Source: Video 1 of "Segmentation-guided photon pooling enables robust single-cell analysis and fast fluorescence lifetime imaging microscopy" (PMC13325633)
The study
The authors compare ways of extracting fluorescence lifetimes from label-free images of living cells when few photons are collected, including summing all photons within each segmented cell before fitting.

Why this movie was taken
It compares three analyses of one field of living, adherent, unstained, untreated PANC-1 human pancreatic cancer cells. The signal is NAD(P)H autofluorescence (two-photon excitation at 750 nm, emission 440/80 nm). Left: decay fitted pixel by pixel (3 × 3 binning). Middle: one fit per cell to its summed decay ("ROI-summed"). Right: pixel-wise fit after CASPI, a computational restoration step. Colour is mean lifetime τm, 0 (blue) to 2000 ps (orange-red); brightness is intensity. Successive frames add more scans of the same field, so the clock (0 to 14 sec) relates to accumulated integration time rather than to an event in the cells. Each scan is given as about 1 s or 1.5 s. Scale bar 50 µm.

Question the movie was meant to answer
How does the lifetime image from each analysis depend on integration time?

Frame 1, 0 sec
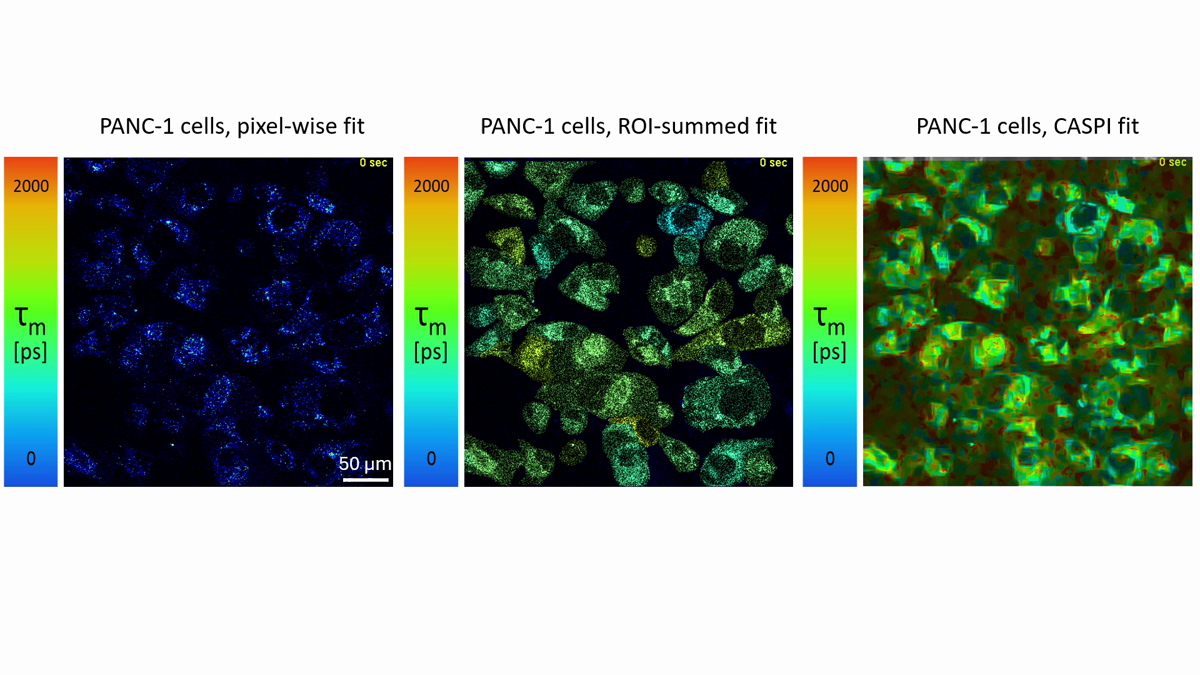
These PANC-1 pancreatic cancer cells are reporting their own metabolism through NADH and NADPH, the electron carriers that link glycolysis, mitochondrial respiration and biosynthesis. Only the reduced forms fluoresce. From other work, free NAD(P)H decays in about 0.4 ns, while enzyme-bound NAD(P)H mostly lasts several times longer (PMC11357354), so mean lifetime reflects the free-to-bound balance, and also which enzymes do the binding. Mitochondria usually hold much of the bound NADH.

The cells are adherent, some touching and others separate. In several, signal surrounds a dark oval, most likely the nucleus, and the brightest grains in the cytoplasm are probably mitochondria-rich regions, though single organelles are not resolved.

No drug has been given, so the test is how many photons are needed to read this steady metabolic state. After the first scan, pixel-wise fitting puts nearly all cells close to zero. That is shorter even than free NAD(P)H, so no plausible mix of free and bound molecules explains it; too few photons per pixel is the likelier cause. Pooling each cell's photons gives roughly 0.5–1.3 ns, consistent with a free and bound mixture. Differences between cells could be metabolic or still partly noise. CASPI also gives intermediate cellular values, but its patchy texture and the lifetimes it assigns to cell-free gaps are not evidence of subcellular metabolism.

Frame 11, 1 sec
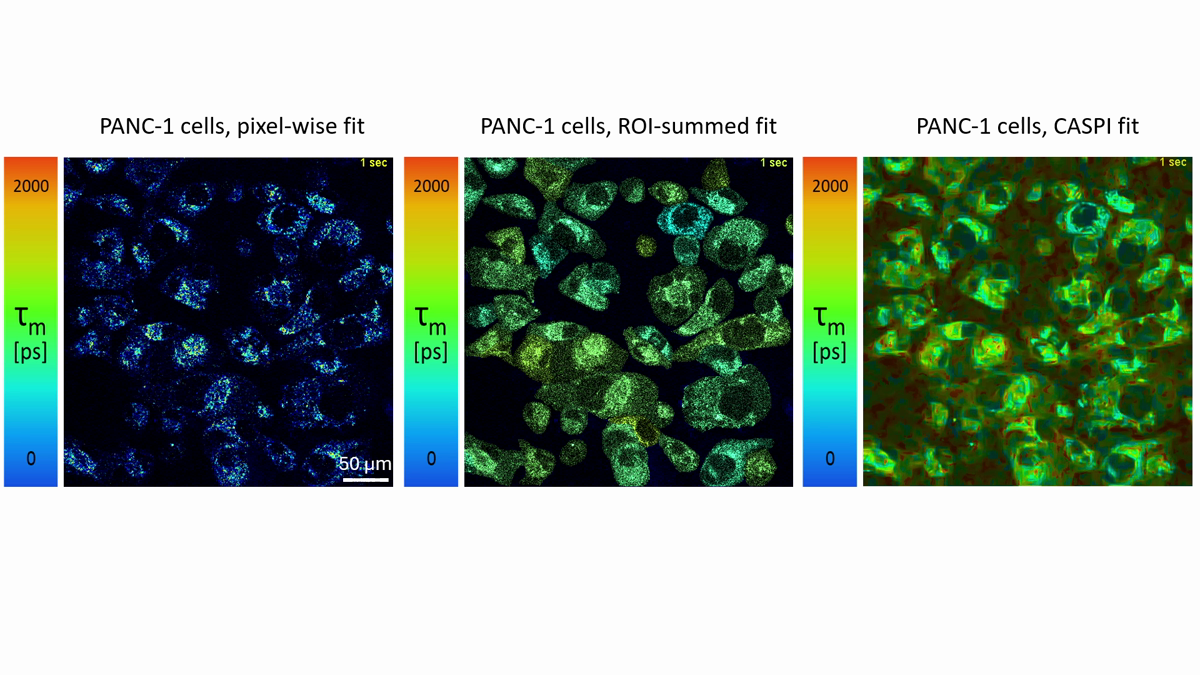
The cells' NAD(P)H pool most likely stayed the same over this interval. Pixel-wise lifetimes rise only where signal is strongest: most of the brightest cytoplasm still reads near the bottom of the scale, with scattered short and intermediate values among it. A real shift from free to enzyme-bound NAD(P)H should also lengthen the pooled lifetimes across the field, yet these typically move by only about 5%, upward in some cells and downward in others, with the middle value near 0.92 ns. This supports photon shortage as the cause of the earlier short readings.

The rise is strongest in the bright cytoplasm beside the dark, probable nuclei, while dim cells and thin margins stay short. Mitochondria-rich cytoplasm could truly hold more bound NADH, but here lifetime follows signal strength, so that contrast cannot yet be trusted.

Several of the longest-lifetime cells move toward the middle in the pooled fit, and the shortest, a cell with a ring of cytoplasm around its nucleus, lengthens from about 0.53 to 0.61 ns. Movement from both extremes suggests the first values were partly noise. The ring cell nevertheless remains the shortest, and is among the shortest with CASPI. It may have a larger free fraction, although the analyses share photons and are not independent confirmation.

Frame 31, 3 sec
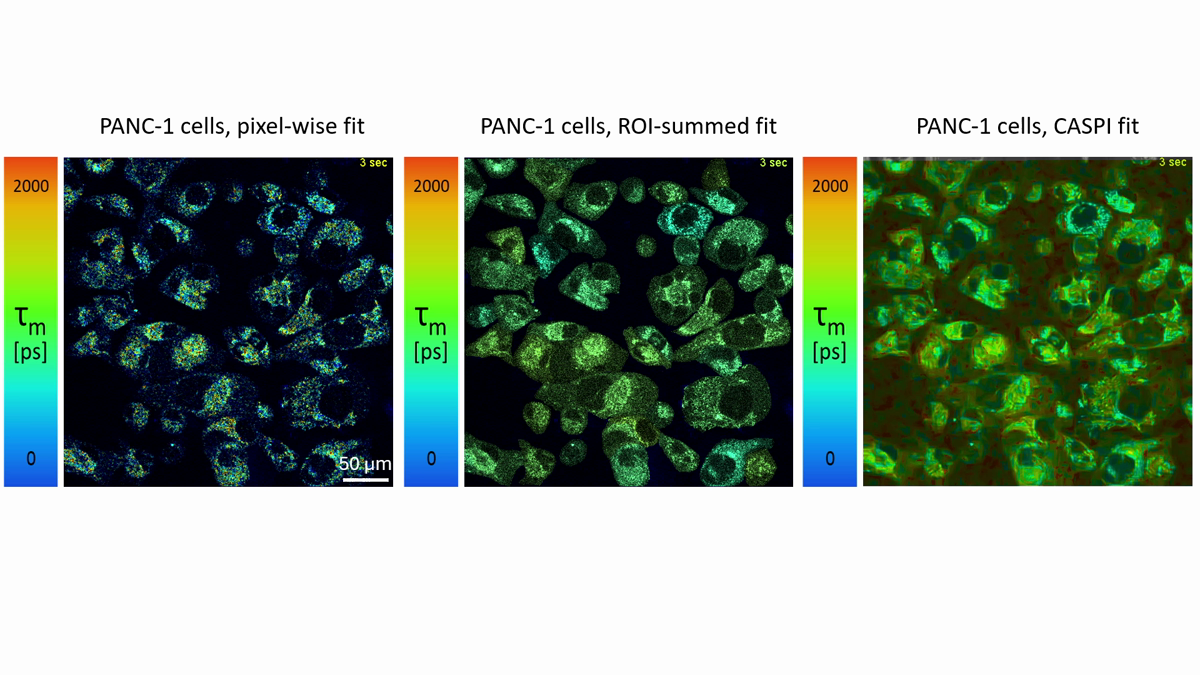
The cells' whole-cell NAD(P)H balance appears steady across the field, since cell outlines hold and pooled lifetimes drift by only a few percent in most cells, some up and some down. Pixel-wise values climb again, and bright cytoplasm now mixes short, intermediate and long lifetimes in adjacent pixels. That scatter probably still reflects few photons rather than a mosaic of differently active mitochondria.

The cell with the perinuclear ring now makes a better case for real metabolic variation. Its pooled value has risen again, to about 0.69 ns, so its first readings exaggerated the contrast. Yet it is bright and stays shorter-lived than several other bright cells in all three analyses, so dimness alone cannot explain its value. A larger free NAD(P)H fraction, as in more glycolytic cells, is one possibility; a different set of binding enzymes is another.

CASPI's patchiness eases, and several probable nuclei stand out as dim and shorter-lived than their cytoplasm. Nuclei lack mitochondria, and in HEK293 cells their NADH is largely free (PMC5054433), so this fits. It is not general, though: the large dark region of the broad, spread cell reads no shorter than its cytoplasm, and so dim a signal leaves all these values uncertain.

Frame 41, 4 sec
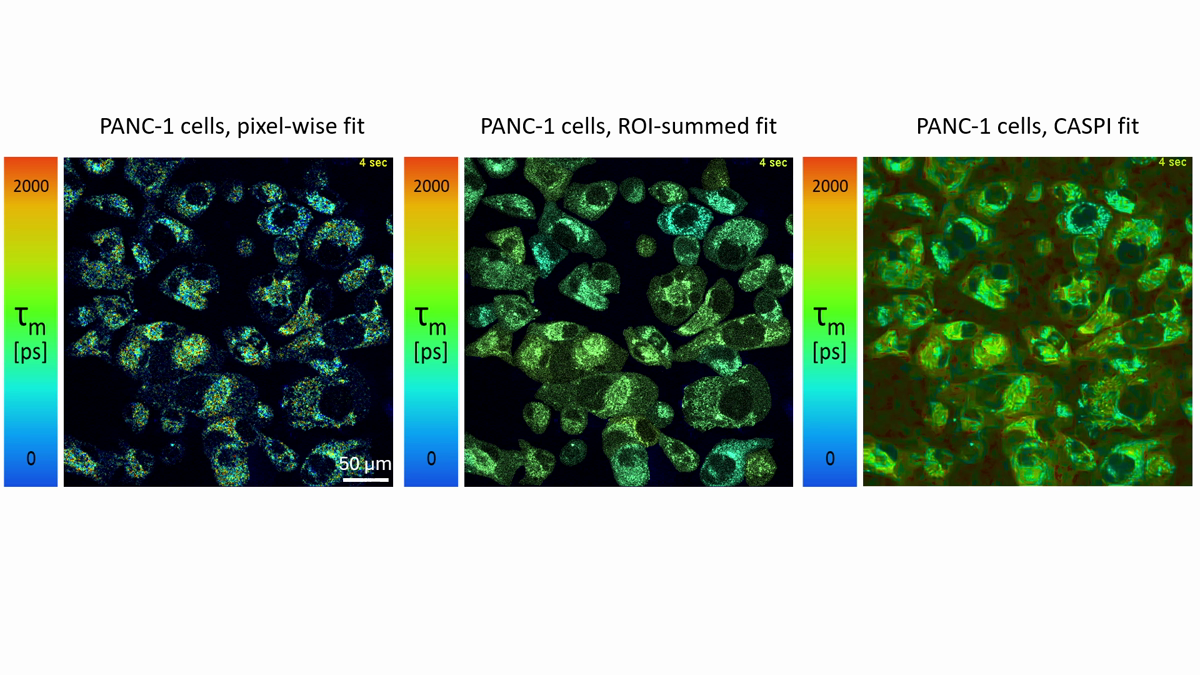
The cells show no clear metabolic change over this interval: most pooled lifetimes barely move, with only slight drifts in a few cells, and the cells keep their shapes. Pixel-wise values continue to rise, including in the cytoplasm around the large, probable nucleus of the broad, spread cell, but more slowly than in the first seconds, as expected if photon shortage is easing. The thinnest, dimmest margins still read near zero.

Neighbouring cytoplasmic pixels still disagree widely. In bright cytoplasm, roughly half of the longest-lifetime pixels lose that status within this one second while others take their place, and long readings become slightly more common overall. Such rapid turnover argues against stable patches of enzyme-bound NAD(P)H there.

Differences between whole cells last better. The cell with the perinuclear ring remains short-lived, while a pair of bright cells near the middle of the field stays longer-lived in all three analyses. These cells probably differ in their free-to-bound balance or binding enzymes, though lifetime alone cannot say which pathway is responsible.

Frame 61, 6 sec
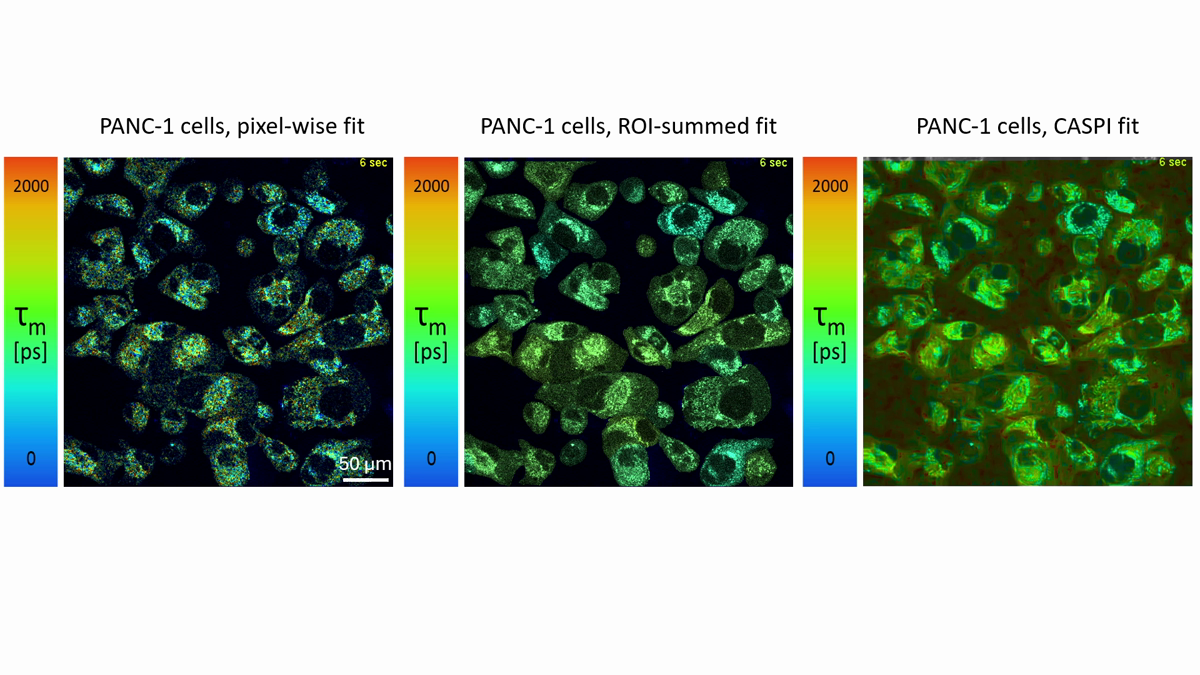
The cells hold a steady NAD(P)H balance: outlines and most whole-cell lifetimes stay put, as expected for untreated cells. The few pooled values that still drift belong mainly to small cells and move both ways, by about 6–7%. Small cells supply few photons, and drift without a shared direction looks like uncertain estimates rather than a metabolic switch.

Pixel-wise fitting gains a little in dim cytoplasm, but neighbouring pixels still disagree, so mitochondrial differences within a cell remain unresolved. The short-lived cell with the perinuclear ring and the longer-lived bright pair keep their ranking, strengthening the case for lasting differences between cells.

One cell near the middle carries bright cytoplasm wedged between at least five dark, rounded compartments. These could be vacuoles, separate nuclei or nuclear lobes; low NAD(P)H signal alone cannot distinguish them. CASPI still assigns long lifetimes to cell-free gaps, probably from background light or the restoration, not bound cellular NAD(P)H.

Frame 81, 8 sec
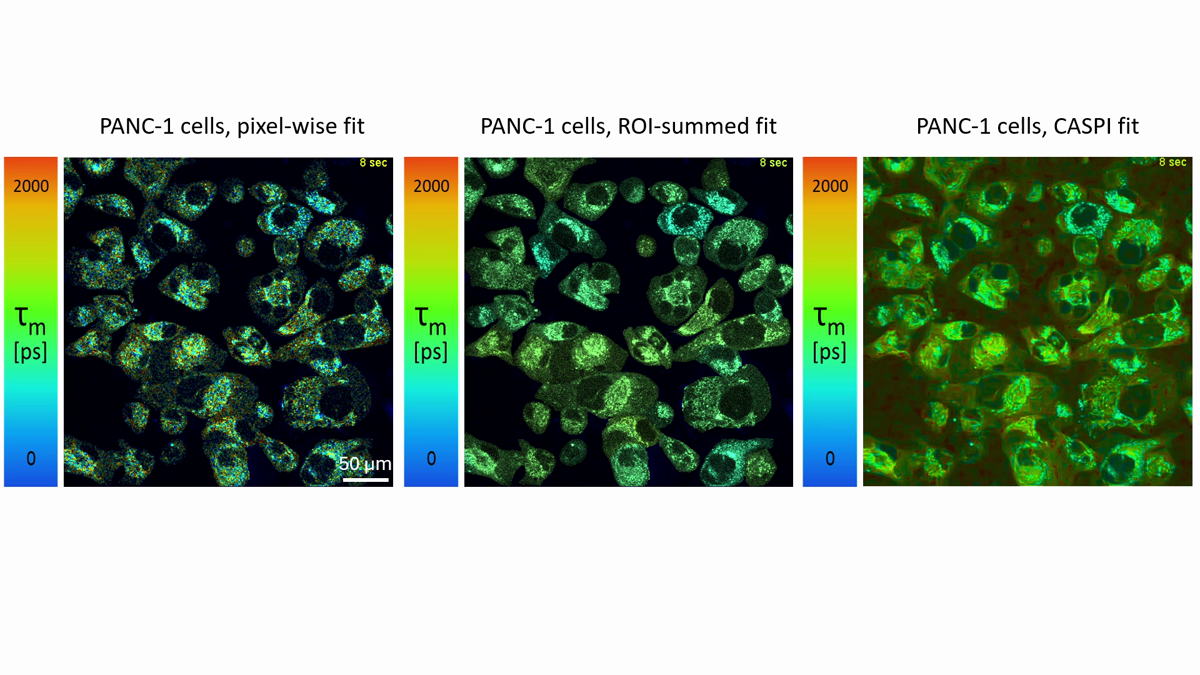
The cells still show no metabolic switch: outlines hold and pooled lifetimes barely move. Nothing has perturbed them except the laser. In HeLa cells, excessive two-photon exposure raises enzyme-bound NAD(P)H, and blebbing or rounding comes well after the first mitochondrial damage (PMC9279287), so the steady pooled lifetimes are better evidence against strong laser injury than the absence of blebs.

Pixel-wise, bright perinuclear cytoplasm has nearly stopped climbing, and its longest values become slightly less common. The bright pair does not change together: long values thin out in one and persist in the other. The main gain is now in dim cytoplasm and thin margins, which read near zero earlier and move toward short and intermediate values, with a few scattered long ones. Enzyme-bound NAD(P)H would hardly move outward this way in many cells at once. More likely, each region passes through an unstable fit as its photons accumulate, bright regions first. This further weakens any reading of the early bright-cytoplasm contrast as mitochondrial binding.

The perinuclear-ring cell stays short-lived in all three analyses. CASPI separates probable nuclei from cytoplasm more cleanly, supporting a real compartment difference in signal, though less securely in lifetime.

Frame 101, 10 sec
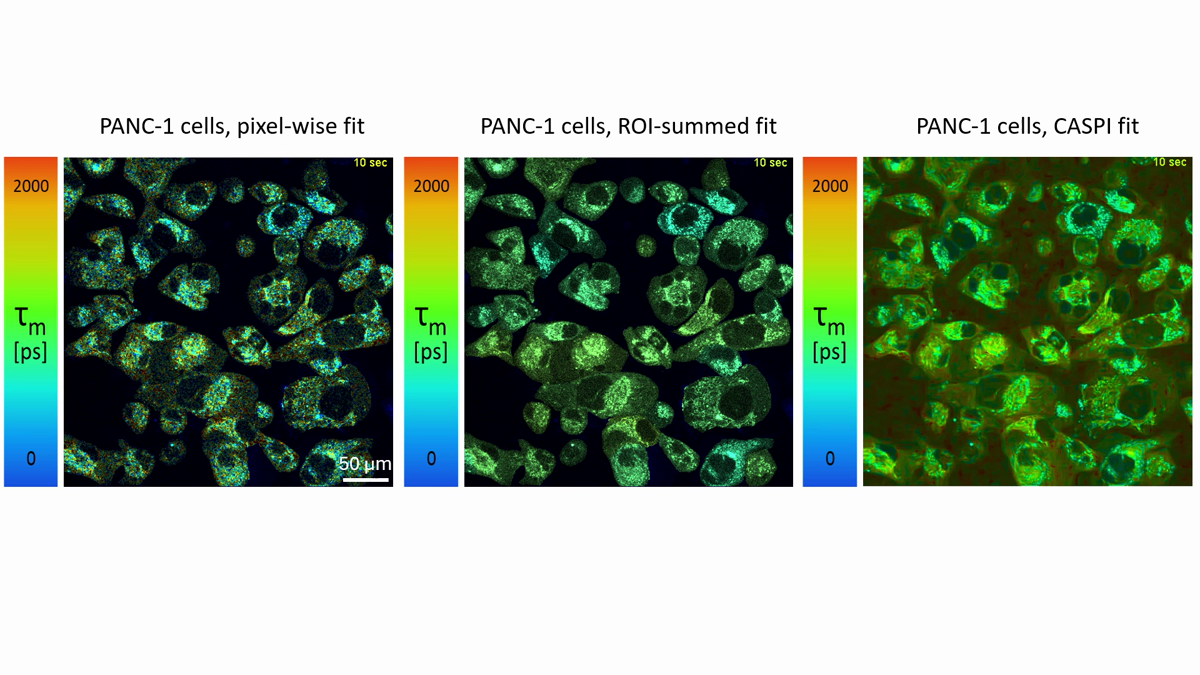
The cells hold their NAD(P)H balance, with outlines and pooled lifetimes almost unchanged. A steady pool is not an idle one: dehydrogenases keep reducing NAD⁺ while lactate dehydrogenase and mitochondrial complex I reoxidise NADH, so a constant lifetime probably reflects matched fluxes, though this movie measures no flux.

In pixel-wise fitting, bright perinuclear cytoplasm, including that of the longer-lived pair, holds its middle value while its scatter narrows. Dim cytoplasm and margins keep catching up, from about 0.3 to 0.6 ns at the midpoint, and scattered long values there become more common. This continues the pattern expected of accumulating photons rather than movement of enzyme-bound NAD(P)H.

The perinuclear-ring cell is not unique: a small bright neighbour and a cell further along the same side of the field also read short in all three analyses. Such differences among untreated cells could reflect cell-cycle stage or local nutrient use, neither tested here. CASPI's values in cell-free gaps scatter a little less but stay centred near 1.45 ns. A value that does not shift as photons accumulate fits a constant background or a bias of the restoration, not cellular metabolism.

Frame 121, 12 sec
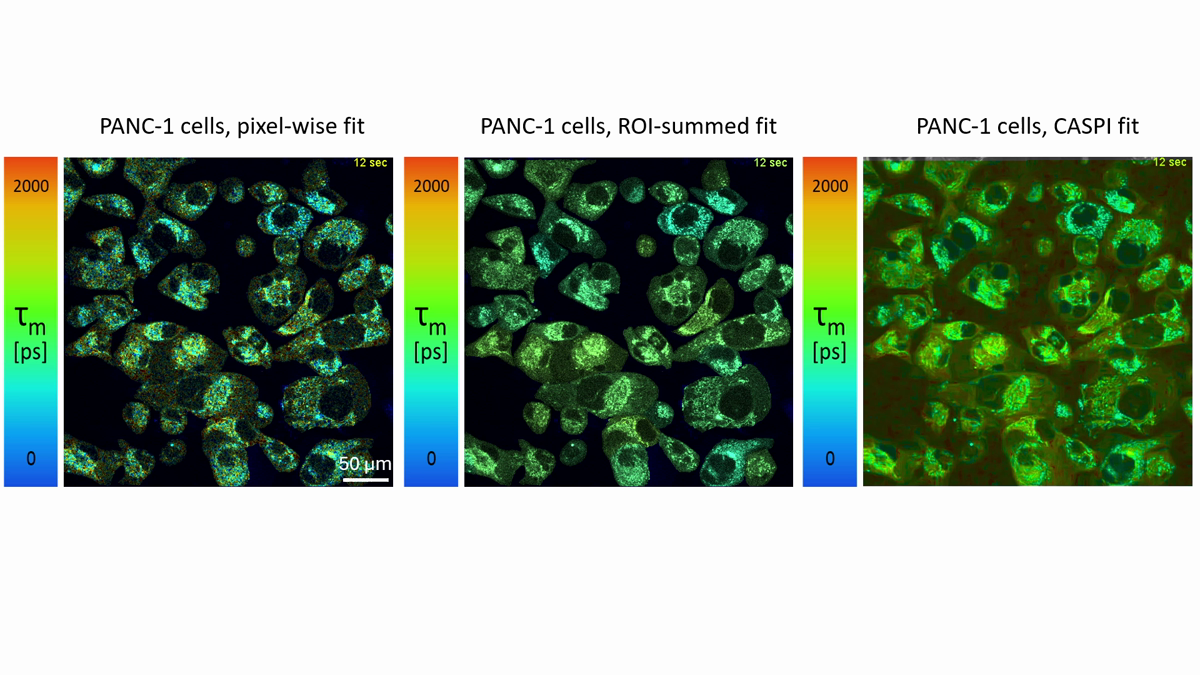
The cells show no new metabolic response: outlines, dark nuclei and whole-cell lifetimes hold. This stability has a limit, because each image sums all scans so far. Late scans add only a small share of the photons, so a brief change in NAD(P)H binding now would be diluted. A large, sustained shift is still unlikely.

The summed signal also tells us about organelles. The grainy perinuclear cytoplasm stays crisp in the bright cells, so the probable mitochondria-rich regions have mostly stayed in place. Small movements of single mitochondria would go unseen.

Pixel-wise scatter narrows only slightly in bright cytoplasm. Dim cytoplasm rises to much the same middle value as bright cytoplasm, about 0.8 ns, though thin margins still mix long and short values. The early impression that bright, mitochondria-rich cytoplasm held longer-lived NAD(P)H has therefore largely gone. The perinuclear-ring cell and its small bright neighbour remain shorter-lived than the bright pair, now with pixel-wise values within about 15% of their pooled ones. That supports cell-to-cell differences in NAD(P)H binding, but still not a map of mitochondrial activity within each cell.

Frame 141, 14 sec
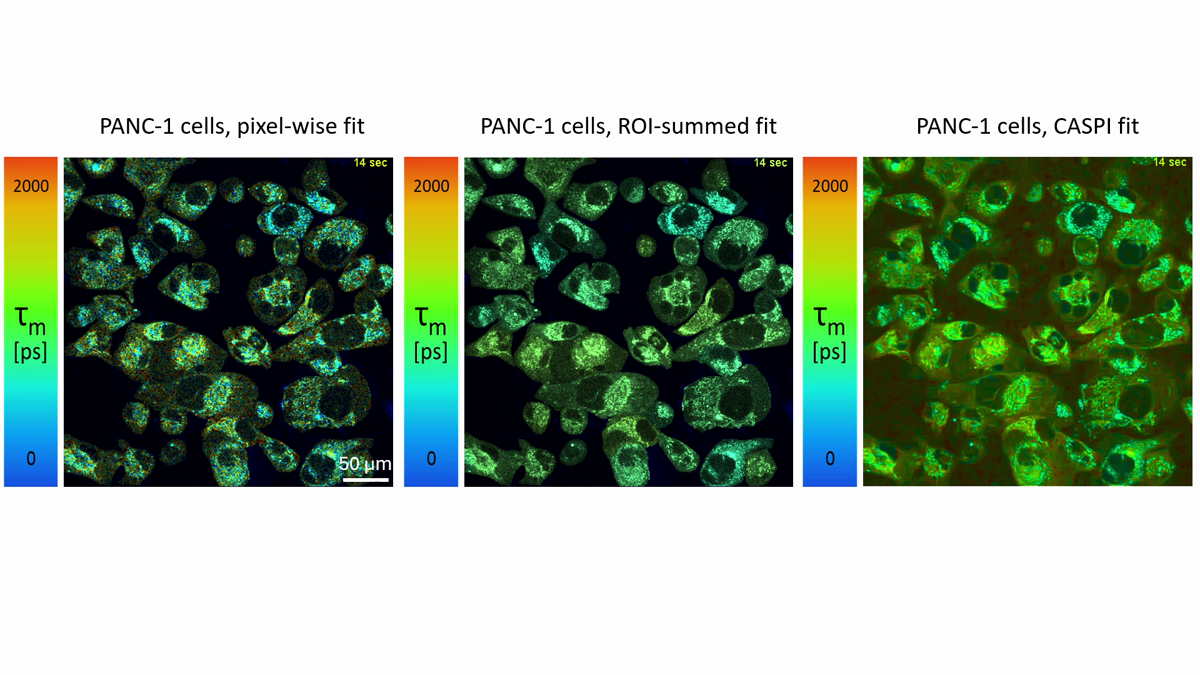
The cells end as they began, with no visible metabolic change: outlines, dark probable nuclei and pooled lifetimes match those two seconds earlier. About half of the whole-cell values lay within 10% of their final level after the first scan and nearly all did by 3 sec, while pixel-wise values climbed in bright cytoplasm and then levelled off slightly below them. One largely steady NAD(P)H pool, sampled with more and more photons, explains both.

What lasts is variation between cells, now spanning about 0.7–1.05 ns. The perinuclear-ring cell still reads short and the bright pair longer, and the three analyses rank the cells similarly, although pixel-wise ranking at first simply followed brightness. These genetically related, untreated cells probably differ in how much NAD(P)H is enzyme-bound or in which enzymes bind it: in solution, NADH lasts about 1.2 ns on malate dehydrogenase and 1.6 ns on lactate dehydrogenase (PMC5883019). NADH and NADPH have nearly identical spectra, so a difference could lie in energy metabolism or in NADPH-dependent biosynthesis and antioxidant defence. Separating these would need metabolic inhibitors.

Within cells, neighbouring cytoplasmic pixels and thin margins still disagree, so mitochondrial differences remain unresolved.

